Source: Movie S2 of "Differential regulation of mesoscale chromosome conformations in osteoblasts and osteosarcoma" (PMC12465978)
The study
The authors label a large part of one chromosome in living human osteoblasts (hFOB1.19) and osteosarcoma cells (U2OS), measure its shape inside the interphase nucleus, and test which chromatin factors influence that shape.

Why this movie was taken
It belongs to the basic description of chromosome shape over time, in an untreated osteosarcoma (U2OS) cell; a companion movie shows an osteoblast. CRISPR-Sirius is used: nuclease-dead Cas9 and a guide RNA carrying PP7 hairpins, bound by a GFP-fused coat protein, target about 836 repeats over about 17 Mb of the long arm of chromosome 19 (C19q). Green (false colour) is this GFP and marks C19q in the nucleus; no other structure is labelled. Single panel, apparently a close-up crop. Each frame is a maximum projection of 10 z-slices 0.25 µm apart. The recording covers 70 min; the file has 8 frames, so probably one every 10 min. No clock or scale bar is seen in the frames supplied.

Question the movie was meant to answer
What shape does the labelled C19q region have in an osteosarcoma cell, and does its overall shape or internal arrangement change over about an hour?

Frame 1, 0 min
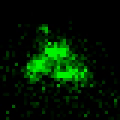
In this interphase osteosarcoma nucleus, a long stretch of chromosome 19 is folded into its own territory. Dead Cas9 and its hairpin-bearing guide RNA sit on about 836 repeats across 17 Mb of C19q, and GFP-coat protein bound to the hairpins reports where that DNA lies. From other work, cohesin loops, contacts between similar chromatin types and tethering to nuclear structures fold such a region, while thermal and ATP-dependent forces keep its loci jiggling within confined volumes. Chromosome 19 is unusually gene-rich and tends to lie in the nuclear interior. The recording asks whether this fold holds its shape for about an hour without perturbation.

At the start C19q is neither a compact ball nor an extended thread: three dense clusters surround a weaker centre, joined by fainter signal, with a small outlying focus beyond one of them. The clusters could be compact chromatin domains or simply stretches rich in target repeats, and projection may stack segments lying at different depths. The outlier is possibly a looped-out part of C19q, though the link is too faint to establish. Scattered weak signal is probably unbound coat protein plus camera noise. Saturation hides any structure inside the clusters.

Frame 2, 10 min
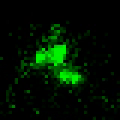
C19q keeps its three-cluster fold over these 10 min, but the clusters shift relative to one another, so the territory holds together without being rigid. Part of the change is a turn of the whole territory by about 15° in the plane: the side cluster swings level with the upper one, while the lower cluster swings the other way. Rotation cannot explain everything, because the gap between the side and lower clusters widens while the side and upper clusters, already the best-joined pair, stay close together, and the upper cluster changes from a flat band to a blockier mass. Tilting in depth could add to this, since projection flattens it; otherwise the chromatin linking the clusters has probably flexed, as expected of a polymer driven by thermal and ATP-dependent motion.

The outlying focus is replaced by fainter, broken signal closer to the upper cluster. A mobile loop may have moved or spread, but noise prevents tracking it. C19q signal falls by about 30% overall and its lit area by about a quarter, most visibly around the side and lower clusters. This could reflect gathering chromatin, bleaching or focus, so compaction is not established.

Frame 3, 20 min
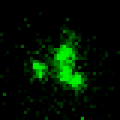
C19q changes which of its parts lie together while staying one territory: the side cluster, closely bridged to the upper one at 10 min, now stands apart with only faint signal between them, while bright signal fills the former gap between the upper and lower clusters. The side cluster had moved level with the upper one and now drops back, so this looks more like fluctuation than steady opening or compaction. The lower cluster's two lobes are more distinct, and the inner lobe reaches toward the upper cluster. Labelled chromatin there has probably stretched or shifted, perhaps as loops and domain contacts form and release, although tilting of the territory in depth could produce part of this, and a projected bridge does not prove contact.

Faint signal beyond the upper cluster persists and shifts sideways with it, which strengthens the idea of a diffuse extension of C19q rather than noise. Signal around the lower cluster is no longer dim, so that local loss was not bleaching; the territory as a whole regains only a small part of the signal it lost by 10 min, so some bleaching remains possible.

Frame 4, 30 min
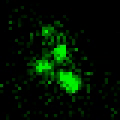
C19q opens out to its most spread arrangement so far, as the upper-lower bridge seen at 20 min is lost. Only faint signal remains between those two clusters, whose separation grows, and the lower cluster's two lobes draw together into one elongated mass. The side cluster again lies closer to the upper one, though the signal joining them is weak. All three clusters now stand apart around a centre weaker than at any earlier time, so this is not simply a return to the starting fold, in which the upper and side clusters were well joined. A link that appears and is lost within 10-20 min, while the three clusters remain recognisable, suggests semi-persistent domains with flexible chromatin between them. The bridging segment has probably relaxed back toward the lower cluster, although it could instead have tilted in depth and overlapped less in projection.

A distinct focus reappears beyond the upper cluster, now on its side-cluster flank, where the diffuse extension lay on the opposite flank at 20 min. This fits a mobile outlying stretch of C19q that alternately spreads and gathers, but its identity across frames is uncertain. The upper cluster covers less area, but the territory as a whole has widened, which argues against general compaction.

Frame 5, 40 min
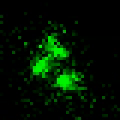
C19q links its side and upper clusters again while the lower one stays apart, so the three-cluster territory persists but its parts are unequally joined. The side cluster, patchy at 30 min, is now a larger, brighter oblique mass, and a clear bridge of intermediate signal runs from its inner end to the upper cluster, where the link was weak before. Meanwhile the lower cluster rounds up at its inner end, and its outer half gives way to dimmer, ragged signal. Opposite changes within one territory argue against bleaching or a general shift in compaction. Probably chromatin is gathering locally in one domain and unfolding in another, although tilting or focus could contribute.

The separate focus beyond the upper cluster is gone, and a continuous bright arm now runs from that cluster toward its former position. This strengthens the case that the outlier is part of C19q, probably a mobile segment drawn back toward the upper cluster, though 10-min sampling leaves its path unseen. The weak centre persists and the overall layout matches that at 30 min closely, so the broad arrangement is outlasting these local changes.

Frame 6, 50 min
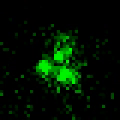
C19q draws its three clusters closer together while keeping them distinct. All three spacings shrink, most strongly between the upper and lower clusters, and a continuous band of intermediate signal now joins the side and lower clusters across the formerly weak centre. Chromatin between those two domains has probably folded in or come into contact, a different pairing from the upper-lower bridge at 20 min, which fits flexible linkers making changing contacts. Because the shortening lies mainly along one axis, tilting of the whole territory in depth explains it about as well as true compaction.

The upper cluster loses its bright arm on the side-cluster flank. It now has a compact core, a short extension on the opposite flank and dim, broken signal beyond. The outlying stretch has probably spread again, so its apparent gathering at 40 min was not a lasting retraction. The lower cluster regains bright signal on its outer side, so its earlier loosening was also temporary.

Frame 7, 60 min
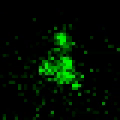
C19q partly loses the three-cluster layout that had persisted for 50 min, although the labelled DNA remains one connected territory. The side cluster loosens from a solid mass into patchy, weaker signal, still joined to the lower cluster by intermediate signal. The lower cluster also becomes uneven, with a small bright focus now just beyond its outer edge. Bright signal lies directly against the lower cluster's inner side and is joined to it. Meanwhile, a dense focus occupies the place of the dim extension beyond the upper cluster and trails faint signal back, so the territory lengthens again along that axis.

The simplest reading is that the outlying stretch has gathered while the upper cluster has moved against the lower one. Alternatively, the upper cluster moved outward and the lower one extended a lobe; 10-min sampling cannot decide. Chromatin has probably unfolded locally in the side domain, but C19q signal as a whole is about a sixth lower than at 50 min, so tilting or loss of focus could account for part of the dimming. The outer focus brightens against this trend, so focus loss alone cannot explain the rearrangement.

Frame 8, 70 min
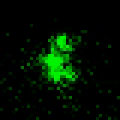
C19q gathers much of its labelled chromatin into one large central mass, so the three-cluster layout now largely gives way while the territory stays connected. Dense signal fills the space between the patchy side domain and the bright signal inside the lower cluster, which at 60 min were distinct peaks joined only by intermediate signal. This mass continues into the lower cluster, whose outer half remains as a dimmer arm around a small gap. The small focus beyond that arm is gone. The side domain has probably folded inward and met its neighbours, although rotation in depth could stack them in projection. Signal recovers to its 50-min level, which argues that the dimming at 60 min was not bleaching, but saturation hides whether the domains mixed or merely touch.

The outer focus persists, slightly larger and better linked to the mass, which makes the 60 min alternative, an outward-moved upper cluster, somewhat more plausible. The projected spread of C19q is now about a quarter smaller than at 30 min with nearly the same total signal, so label loss does not explain the gathering. Over 70 min, this C19q region remains a cohesive, irregular territory but repeatedly rearranges inside; one cell cannot show whether this late gathering lasts.

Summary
Dead Cas9 and PP7-bound GFP report how 17 Mb of C19q is folded in this osteosarcoma nucleus. From other work, loops and domain contacts organise such a region, while thermal and ATP-dependent motion keeps it moving.

At 0 min C19q forms three dense clusters around a weaker centre, with an outlying focus; the upper and side clusters are already the best-joined pair. By 10 min the territory has turned by about 15° and the side and upper clusters lie level, still joined. At 20 min they are apart and the upper and lower clusters are bridged instead, a link lost by 30 min, when the territory is most spread. At 40 min the side cluster consolidates and links to the upper one again, while the outer part of the lower cluster loosens. At 50 min the clusters lie closer together, with a band linking the side and lower ones. By 60 min the layout partly breaks down, and at 70 min much of the label fills one central mass, with a dense focus beyond it.

Probably flexible chromatin between semi-persistent domains lets their links change, although tilting of the territory in depth could mimic some changes.

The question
The movie answers this partly. C19q forms an irregular, multi-lobed territory, neither a compact ball nor an extended thread (0 min). It stays in one neighbourhood throughout, but its internal arrangement clearly changes: compare the separate side cluster and upper-lower bridge at 20 min, the side-upper link with a detached lower cluster at 40 min, the side-lower link at 50 min and the central mass at 70 min. Most 10-min steps change the pattern more than image noise would, even after allowing for in-plane rotation and drift; 30 to 40 and 50 to 60 min are close to the noise.

Its overall outline also fluctuates rather than holding until late: the length-to-width ratio swings between about 1.1 (20 min) and 1.9 (30 min), near 1.2 at 50 min and 1.6 at 60 and 70 min. Its projected spread falls by about a quarter from 30 to 70 min at nearly constant total signal. Whether that is true compaction is unresolved, because projection hides rotation, bright signal is saturated, and the change comes at the end. In the companion osteoblast movie, C19q keeps a longer, band-like row of clusters (ratio about 2.4-3.2) for the same time. That contrast is suggestive only: it is one cell of each type, and the osteoblast label is brighter.

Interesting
First, the clusters change partners: side-upper at 0 and 10 min, upper-lower at 20 min, side-upper again at 40 min, side-lower at 50 min. This could reflect transient domain contacts. I am fairly sure the projected links change, but less sure that they are physical contacts. In other human cells, loop-domain anchors come close about once per hour for 6-19 min (PMC12695666), but those domains are under 1 Mb, much smaller than this 17-Mb region, so 10-min frames cannot tie these links to cohesin. Unprojected stacks, taken faster with each domain in a different colour, would test contact, and cohesin depletion would test whether loop extrusion contributes. Separate colours could also exclude neighbouring chromosome copies, since U2OS is aneuploid.

Second, an outlying segment appears to alternate between a focus (0, 30 min), a bright arm (40 min) and diffuse signal (10, 20, 50 min). It may be a mobile, looped-out stretch; confidence is moderate to low. Labelling one locus there and blocking transcription would test its identity and what drives it.

Third, scattered background is sparser beyond the upper cluster than below the territory in every frame, except that the two are close at 30 and 40 min on the side-cluster flank. C19q may lie beside a region with little free coat protein, such as the nuclear edge or a nucleolus. This is a low-confidence guess; lamina and nucleolar markers would settle it.

